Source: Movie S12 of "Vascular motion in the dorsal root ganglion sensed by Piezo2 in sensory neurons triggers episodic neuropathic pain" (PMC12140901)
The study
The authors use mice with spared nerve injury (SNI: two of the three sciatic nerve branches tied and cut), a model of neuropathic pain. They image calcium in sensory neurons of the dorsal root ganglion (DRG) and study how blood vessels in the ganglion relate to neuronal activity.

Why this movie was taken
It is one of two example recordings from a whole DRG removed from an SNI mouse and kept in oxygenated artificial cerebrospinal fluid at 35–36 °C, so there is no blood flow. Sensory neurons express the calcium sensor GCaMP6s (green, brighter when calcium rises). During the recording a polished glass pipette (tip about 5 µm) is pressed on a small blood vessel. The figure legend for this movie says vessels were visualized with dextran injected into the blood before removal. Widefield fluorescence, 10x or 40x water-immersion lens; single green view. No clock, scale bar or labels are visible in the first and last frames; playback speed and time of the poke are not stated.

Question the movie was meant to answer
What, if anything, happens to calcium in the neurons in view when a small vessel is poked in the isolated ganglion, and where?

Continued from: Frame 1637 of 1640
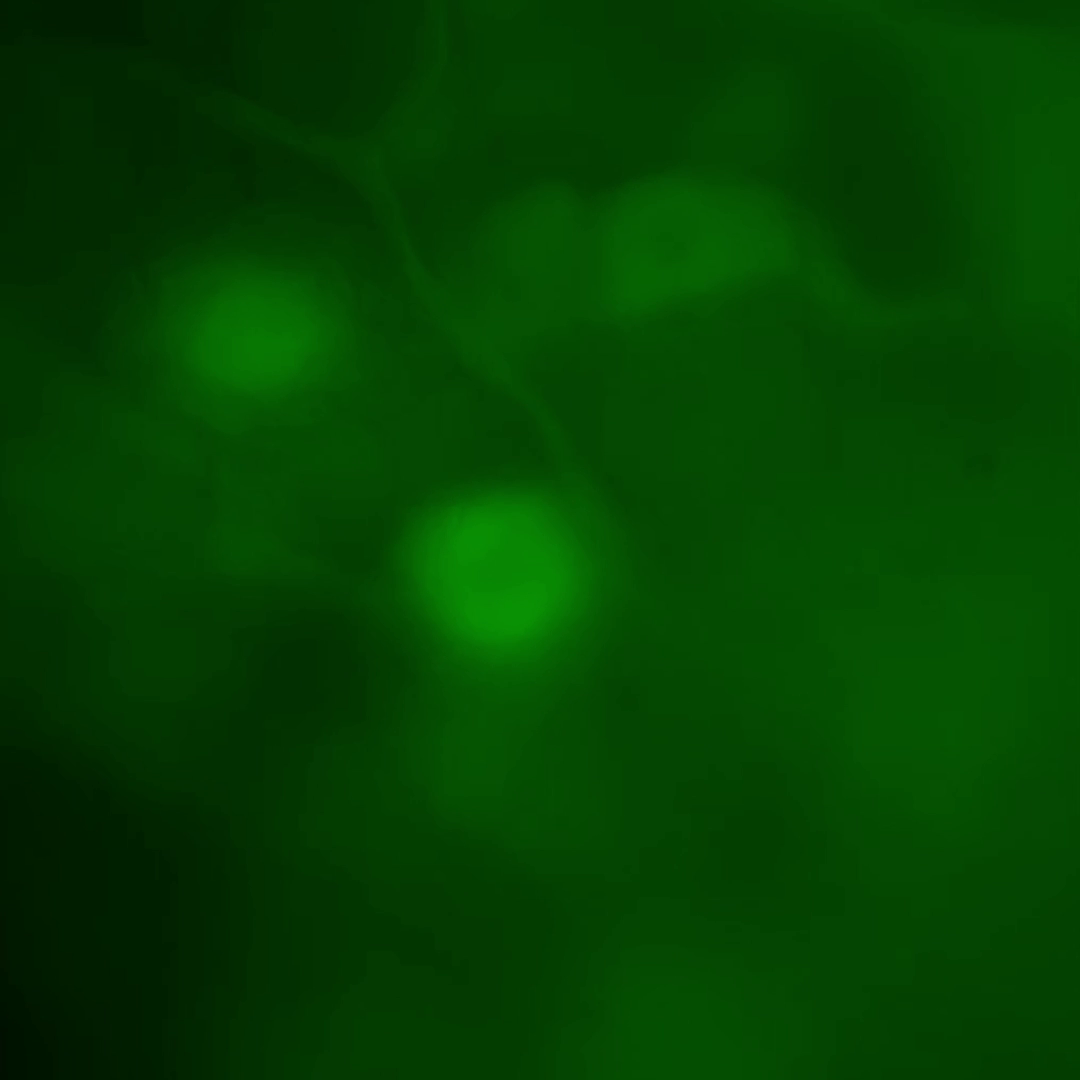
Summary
Sensory neurons in the DRG are wrapped by glia and lie close to capillaries. Here there is no blood flow, so pressing a vessel tests whether local force can excite them. Times are frame numbers, as no clock is shown. The target vessel faded under a glowing tip three times, about 256–300, 490–620 and 1240–1310; the authors' arrow appears with the second. After the first, the large neuron touching the vessel showed a small transient (about 385–453). At the start of the second, the triangular soma and bright neuron brightened briefly, and an edge soma began to rise from about 565, during the push. After release the large neuron fired (peak about 700), followed by a distant edge soma, the bright neuron, then the triangular soma and a blurred deeper cell (from about 850). The first responder recovered while the bright and triangular neurons held plateaus. A neuron across the pipette fired near 1120, and the large neuron again at 1141–1150. As the third push eased, the large neuron rose again (peak about 1312–1315), and the neuron across the pipette followed (about 1340). The large neuron then climbed from about 1500 to its highest level before focus shifted at 1576.

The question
The movie answers partly. Calcium rose strongly in several neurons during and after the labelled push: the one touching the poked vessel, others near the tip, and some well away, several beside other vessels. The large neuron was about twice as bright at 1637 as at frame 1 in a roughly similar plane, so focus alone cannot explain it. The vessels stayed continuous, without obvious leak. Cause is less clear: most strong responses were delayed, the large neuron also fired between pushes (1141–1150), the push times are inferred from the vessel's fading, and no unpoked control is shown. Injured-nerve models can show spontaneous activity in DRG neurons without any poke (PMC6529466). Vessel-specific force cannot be separated from general tissue deformation here. Companion recordings in living SNI mice point toward the vessel: a vessel poke lit up a cluster of neurons, whereas a poke of the cellular area, by its caption, did not, but preparation and scale differ.

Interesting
First, distant neurons were recruited out of distance order: one edge soma rose during the labelled push, before the neuron touching the vessel, another rose before the nearer triangular soma, and the neuron across the pipette fired much later. Signalling along vessels or glia is possible; activated satellite glia can excite neurons through ATP (PMC9330736). Dye coupling between neurons and glia around neighbouring neurons was absent in young adult mice (PMC9916822), though injury can increase coupling. Confidence in the order is good, in the route low. Map the vessels in 3D, image endothelial, pericyte and glial calcium, and block gap junctions or ATP receptors.

Second, the large neuron stayed quiet while each push was held and rose afterwards: after about 75–85 frames, about 55 frames, and immediately on release. This suggests a slow mediator or a response to release. Confidence is low, with three push-like episodes, unequal delays and one burst between pushes. Record the tip position, vary force and duration, and poke tissue beside the vessel.

Third, recovery differed: the large neuron's first transients were brief, although its floor crept upward, whereas the triangular soma's plateau lasted about 280 frames and the bright neuron stayed high far longer. This could reflect sustained firing, different calcium clearance or sensor saturation. The difference is fairly certain, its cause not. Pair calcium imaging with electrical recording, block sodium channels, and identify neuron subtype and injury status.

